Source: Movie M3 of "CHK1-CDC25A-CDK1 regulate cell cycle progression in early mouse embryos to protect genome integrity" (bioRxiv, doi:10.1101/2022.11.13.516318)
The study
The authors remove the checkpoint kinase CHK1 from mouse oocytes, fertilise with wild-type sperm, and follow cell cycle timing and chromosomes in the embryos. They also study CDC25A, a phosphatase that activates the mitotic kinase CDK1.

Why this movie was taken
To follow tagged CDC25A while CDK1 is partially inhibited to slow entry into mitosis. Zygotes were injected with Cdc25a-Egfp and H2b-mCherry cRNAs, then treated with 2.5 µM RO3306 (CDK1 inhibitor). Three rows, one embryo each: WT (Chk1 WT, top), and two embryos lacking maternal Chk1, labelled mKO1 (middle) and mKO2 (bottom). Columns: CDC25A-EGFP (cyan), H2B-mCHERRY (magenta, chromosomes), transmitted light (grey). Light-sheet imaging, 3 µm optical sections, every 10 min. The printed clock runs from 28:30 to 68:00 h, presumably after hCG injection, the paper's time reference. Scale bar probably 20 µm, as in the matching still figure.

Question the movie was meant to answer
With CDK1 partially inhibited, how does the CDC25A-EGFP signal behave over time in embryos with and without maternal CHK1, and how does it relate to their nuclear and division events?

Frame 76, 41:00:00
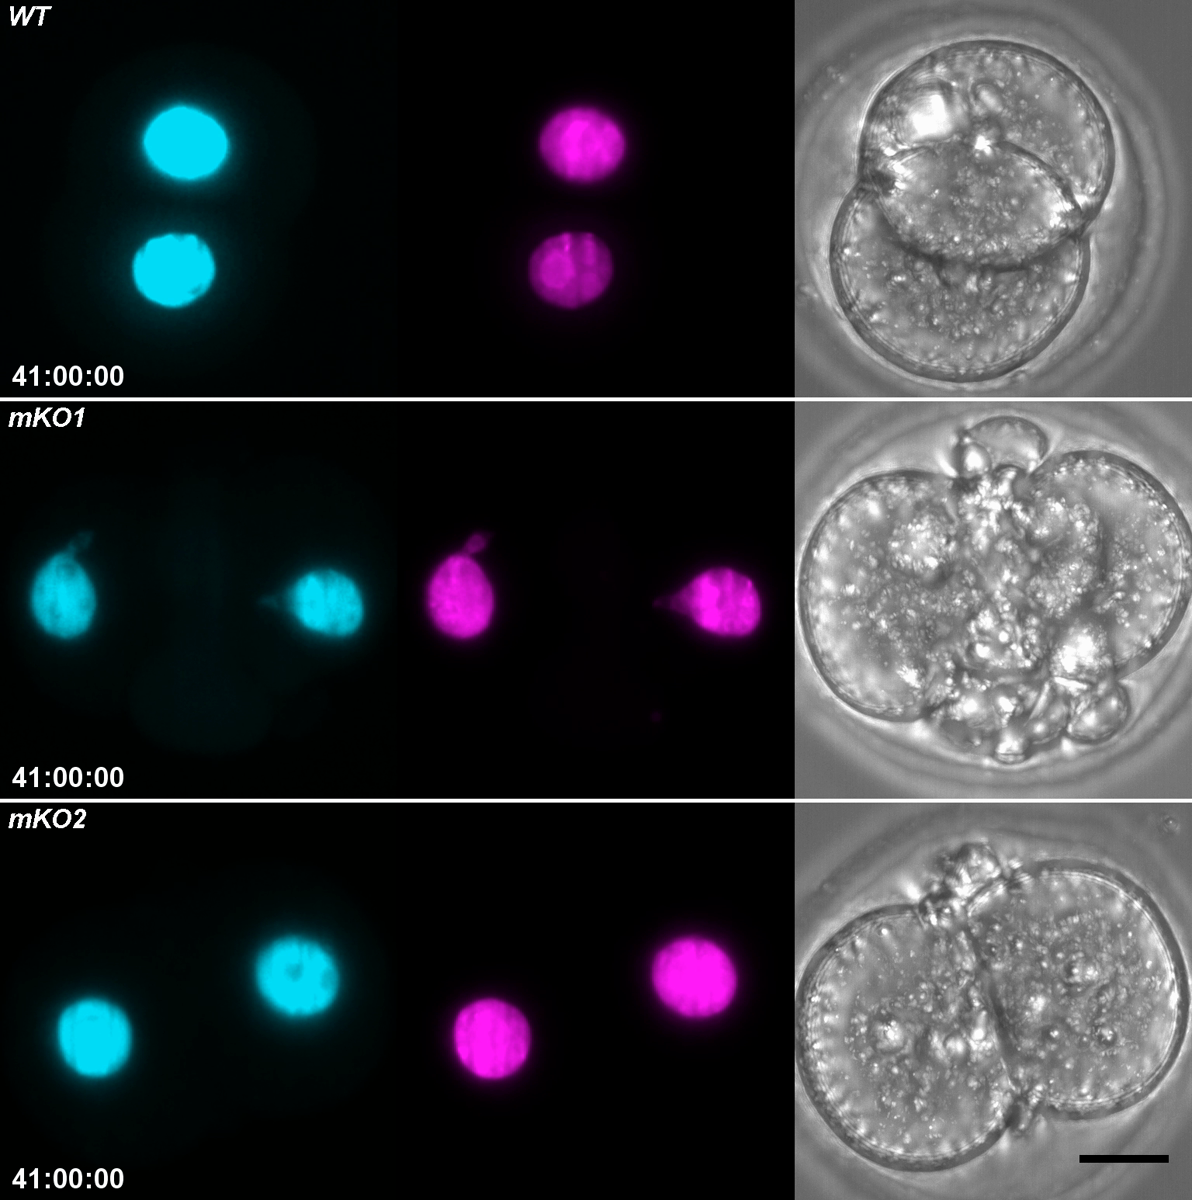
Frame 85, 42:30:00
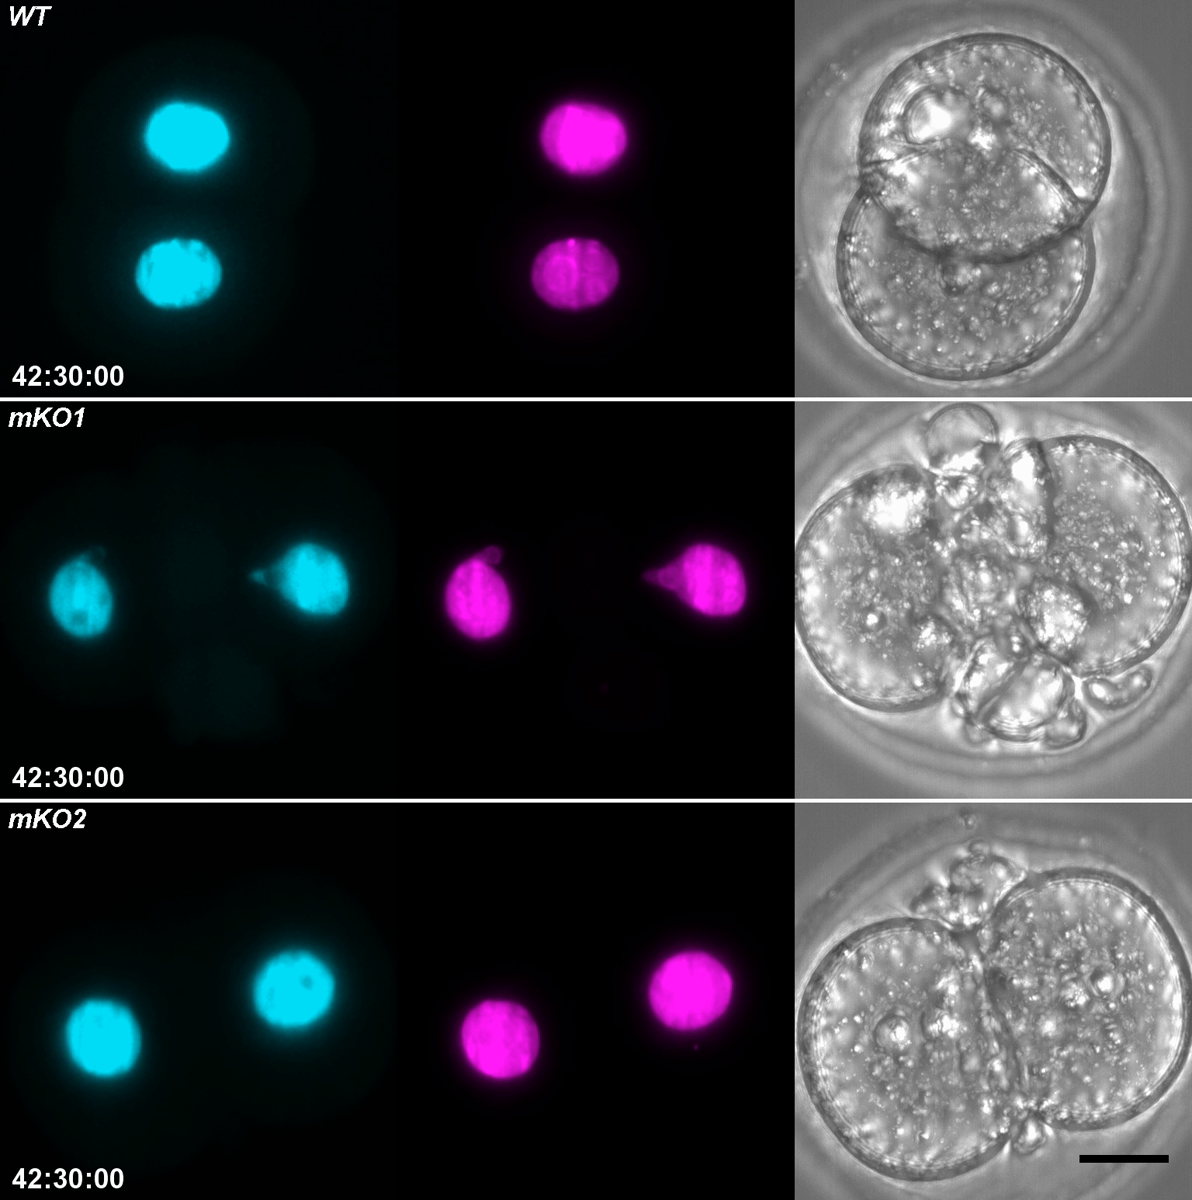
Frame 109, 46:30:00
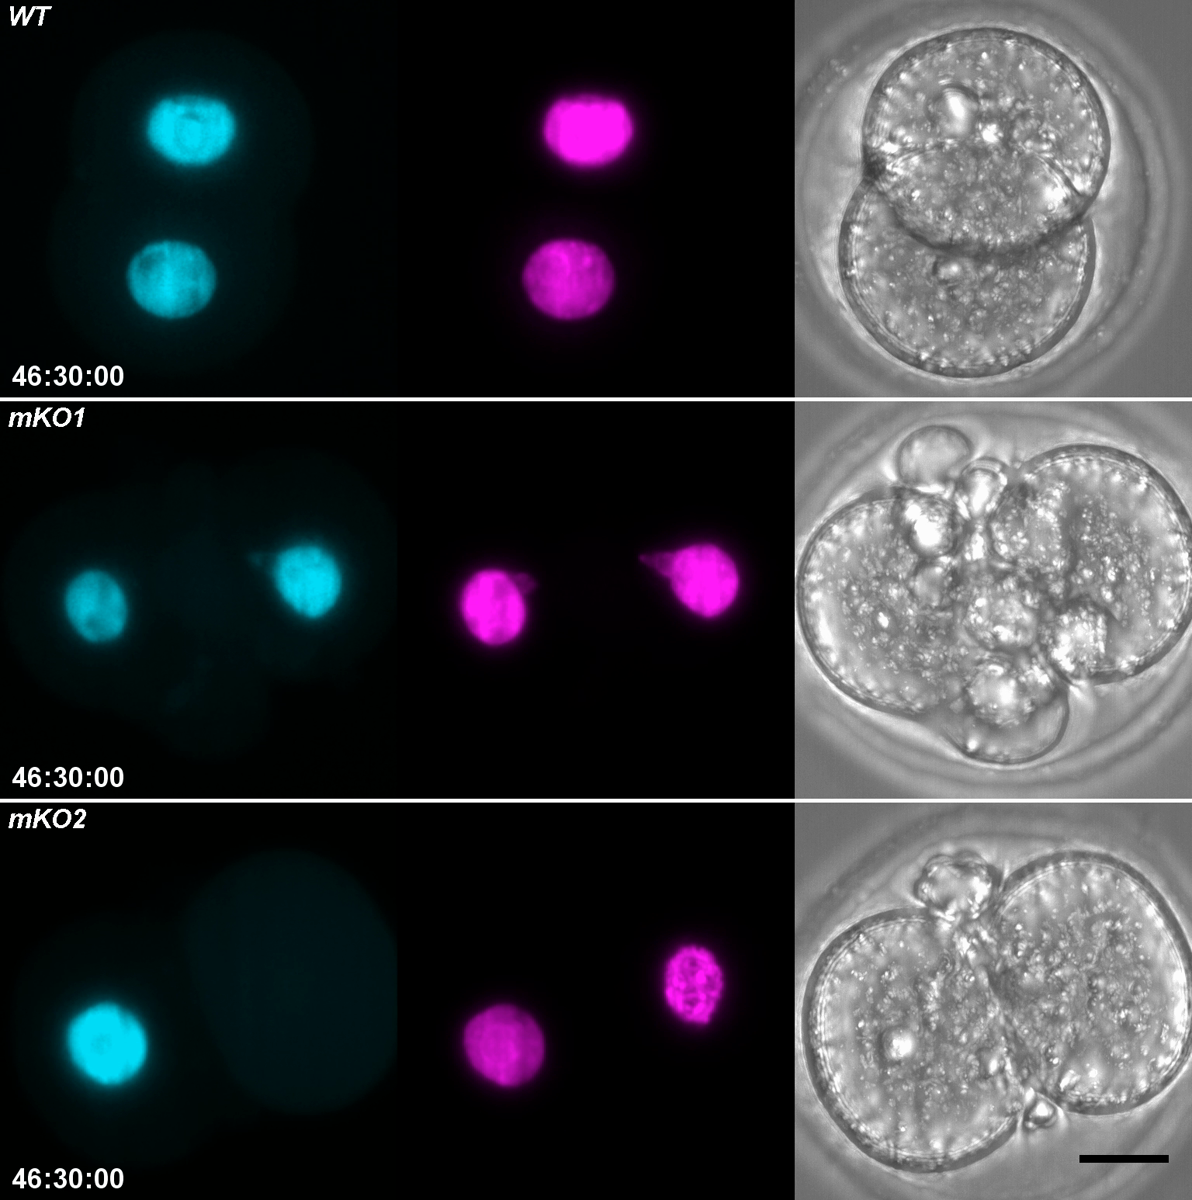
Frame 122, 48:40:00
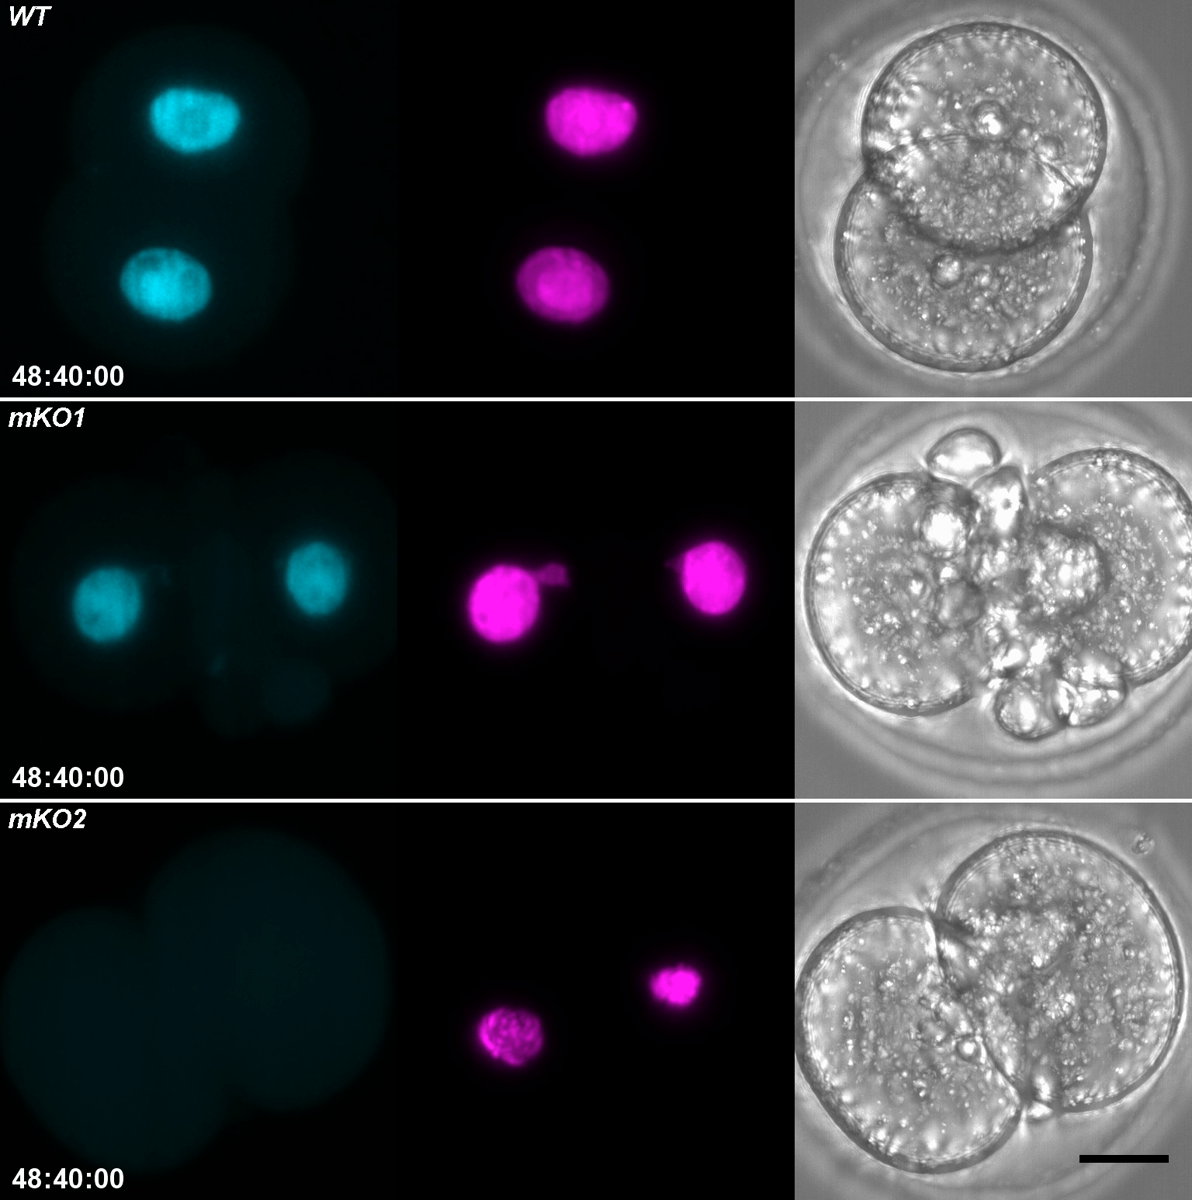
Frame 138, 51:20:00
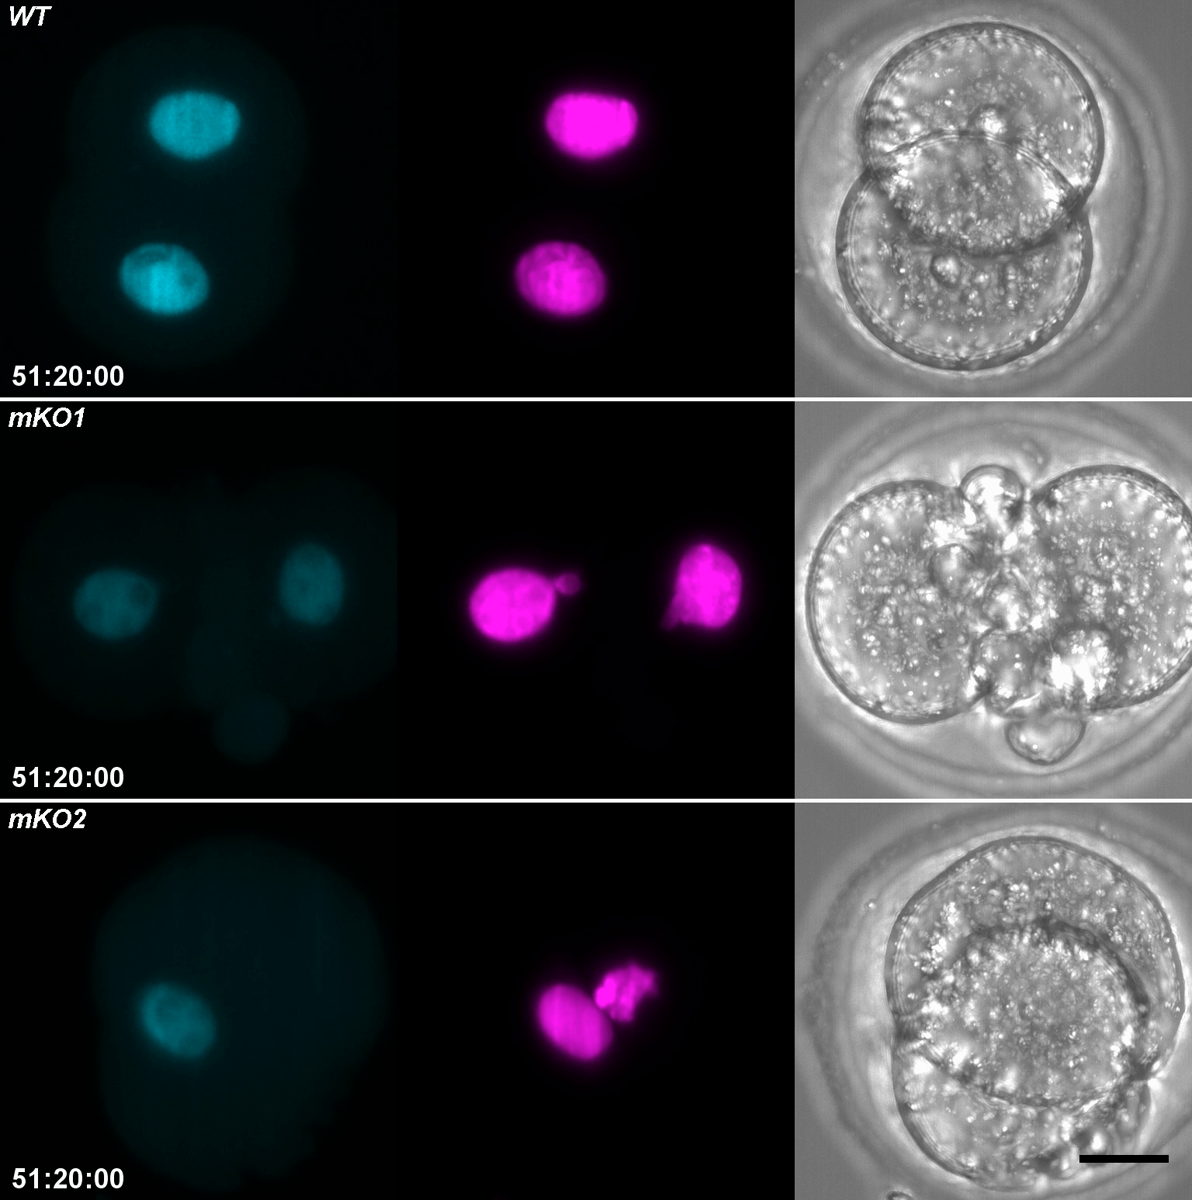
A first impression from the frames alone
In the second cycle CDC25A leaves the nucleus well before chromatin visibly condenses, more slowly than in the zygote. Seen: one nucleus begins dimming at 45:10, has lost about two thirds by 45:50 while still round and full-sized, and is clumped by 46:30. The sister falls by 47:30 with smooth H2B and turns grainy only at 48:00. Cytoplasmic signal rises at the same time. The exit takes about an hour, against 20-40 min in the zygotes, where it ran alongside condensation. Inference: regulated export or reduced import may come before full CDK1 activation, and partial CDK1 inhibition may stretch this normally brief step. If early CDK1 activity drives the exit, CDC25A relocation could be a feedback step rather than a result of envelope breakdown.

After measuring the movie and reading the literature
CDC25A drains from the nucleus before it breaks down
In one mouse two-cell embryo lacking maternal CHK1 and kept in a weak CDK1 inhibitor, the tagged activator CDC25A drained out of both still round nuclei over about an hour, with roughly half gone when the chromosomes first began to look condensed; whether it was exported or simply leaked out cannot be told from this movie.

What is untested comes first: no inert reporter, lamin marker, CDK1 sensor or export inhibitor is present, so neither export nor leakage can be shown, and the key case is two sister cells of one embryo.

CDC25A activates CDK1, and CDK1 takes the nucleus apart, so it matters whether CDC25A leaves before or because of envelope breakdown. The first reader proposed that in the second division of mKO2 it leaves well before chromosomes condense, and more slowly than in the zygote.

In 2 of 2 mKO2 blastomeres nuclear CDC25A-EGFP falls smoothly while the nucleus keeps its area and nearly its edge sharpness until about 90% has gone. Cytoplasmic signal rises. Loss leads first H2B texture by about 30 and 20 min, against 2-12 min in 3 zygotes. Only one of the two nuclei is unsaturated in H2B, but it gives the same order. About half of CDC25A is still inside at first texture, so 'well before' is generous at 10-min sampling.

The rate claim is weaker. The 90-to-10% fall is longer (54 and 47 against 33, 29 and 27 min), but the first half nearly overlaps (27 and 21 against 20, 16 and 13 min). Zygotes finish with an abrupt step, so much of the difference is a longer tail. RO3306 alone cannot explain it, since zygotes were in it too.

Exit before dispersal is not special to the second cycle: in 3 of 3 zygotes bounded pronuclei are still visible with 66-81% gone.

Mechanism: leakage through opening pores, or lost import, is my first choice (about 0.5), because a reporter is known to leak early in prophase before visible condensation in chicken cells, where CDC25A/B also leave chromatin early. One measurement goes against it: in M2 the unrelated nuclear reporter mCDT1-EYFP does not lead condensation in any of 4 entries (-10 to 5 min), though without RO3306 and in different embryos. That leaves CDC25A-specific export possible (about 0.2). Early CDK1 as the driver is inference only.

The paper plots the drop (Fig. 3G) and shows the cytoplasmic gain (S4J), but labels it as following breakdown and takes signal disappearance as NEBD. In these two cells most of the drop precedes loss of the visible nuclear boundary. That would shift timing by about an hour or less and leave the paper's conclusion standing.

Deciding test: an inert NLS reporter and lamin marker in the same blastomere every 1-2 min, with and without RO3306 and a CRM1 inhibitor. Solc 2008 on Cdc25A in oocytes could not be opened.

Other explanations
(1) Regulated CDC25A export or reduced import before full CDK1 activation: about 0.22. For: the lead over condensation in 2 of 2, absent for mCDT1 in 4 of 4; CDC25A/B leave chromatin in early prophase. Against: nothing separates it from leakage, and the lead is short (2-12 min) for the same protein in the same inhibitor in 3 of 3 zygotes.
(2) Release at envelope breakdown, as the paper words it: about 0.08 for the bulk of the fall. Against: nuclear boundary persists until about the last 10%. For: no envelope marker, so partial breakdown with a retained shape is not excluded.
(3) Degradation: about 0.05. Against: cytoplasm rises in step. For: the measured rise (5 units) is below the 8-9 expected on a linear display.
(4) Late detection of condensation: about 0.3 that it accounts for most of the lead; it can coexist with the mechanisms above. Two-cell nuclei are smaller and more densely labelled than pronuclei, and H2B was autocontrasted.
(5) Slowness caused by RO3306: untested. The faster zygotes were in it too, and one uninhibited Chk1 mKO trace in Fig. 3D also takes very roughly an hour by eye.

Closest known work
Nearest: PMC8823707 (opened), chicken DT40 CDK1-as cells; nuclear barrier lost early in prophase before lamina breakdown and visible condensation (3xGFP-NLS; cites Lenart 2003, Dultz 2008); CDC25A/B leave chromatin in early prophase. Same: nuclear content mixes before condensation. Left as new: live CDC25A in mouse blastomeres, a time course near an hour, and its order against H2B texture, in one embryo.
PMC5748970 (opened at keywords): mouse embryos, cyclin B1; scores NEBD by loss of nuclear PCNA; no Cdc25A exit in the passages shown.
PMC3542359 (opened at keywords): mouse oocytes; Cdc25A nuclear at GV stage, Cdc25B moves INTO the nucleus before GVBD.
Solc 2008, Cdc25A in mouse oocytes (PMC2430978; tried, not available): an unchecked gap that could already hold this.
PMC11962124 (title and opening only): PLK1 inhibition gives a prolonged prophase-like state with low, slowly rising CDK1.
PMC10355831 (title and opening only): stepwise pore disassembly in C. elegans.

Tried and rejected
Bleaching, drift or laser change: rejected, the sister stays at plateau. Repeated frames: none flagged. H2B saturation as sole cause of the order: rejected for the left blastomere only. Left blastomere's H2B dimming (215 to 120, 46:00-47:30): autocontrast responding to its sister, not biology. Cytoplasmic H2B-mCherry as a leakage marker: unusable because of autocontrast. M4: CDC25A gone by second mitosis, and its EGFP fills the whole cell. Tail half-life: about 11 min in both mKO2 blastomeres against 8.6 min in one M2 entry with only 3 points: too few to claim a slower tail. Second WT two-cell blastomere of M2 was tabulated but not fitted. M1, M5 and M6 not opened: no CDC25A reporter in the captions and Methods read.

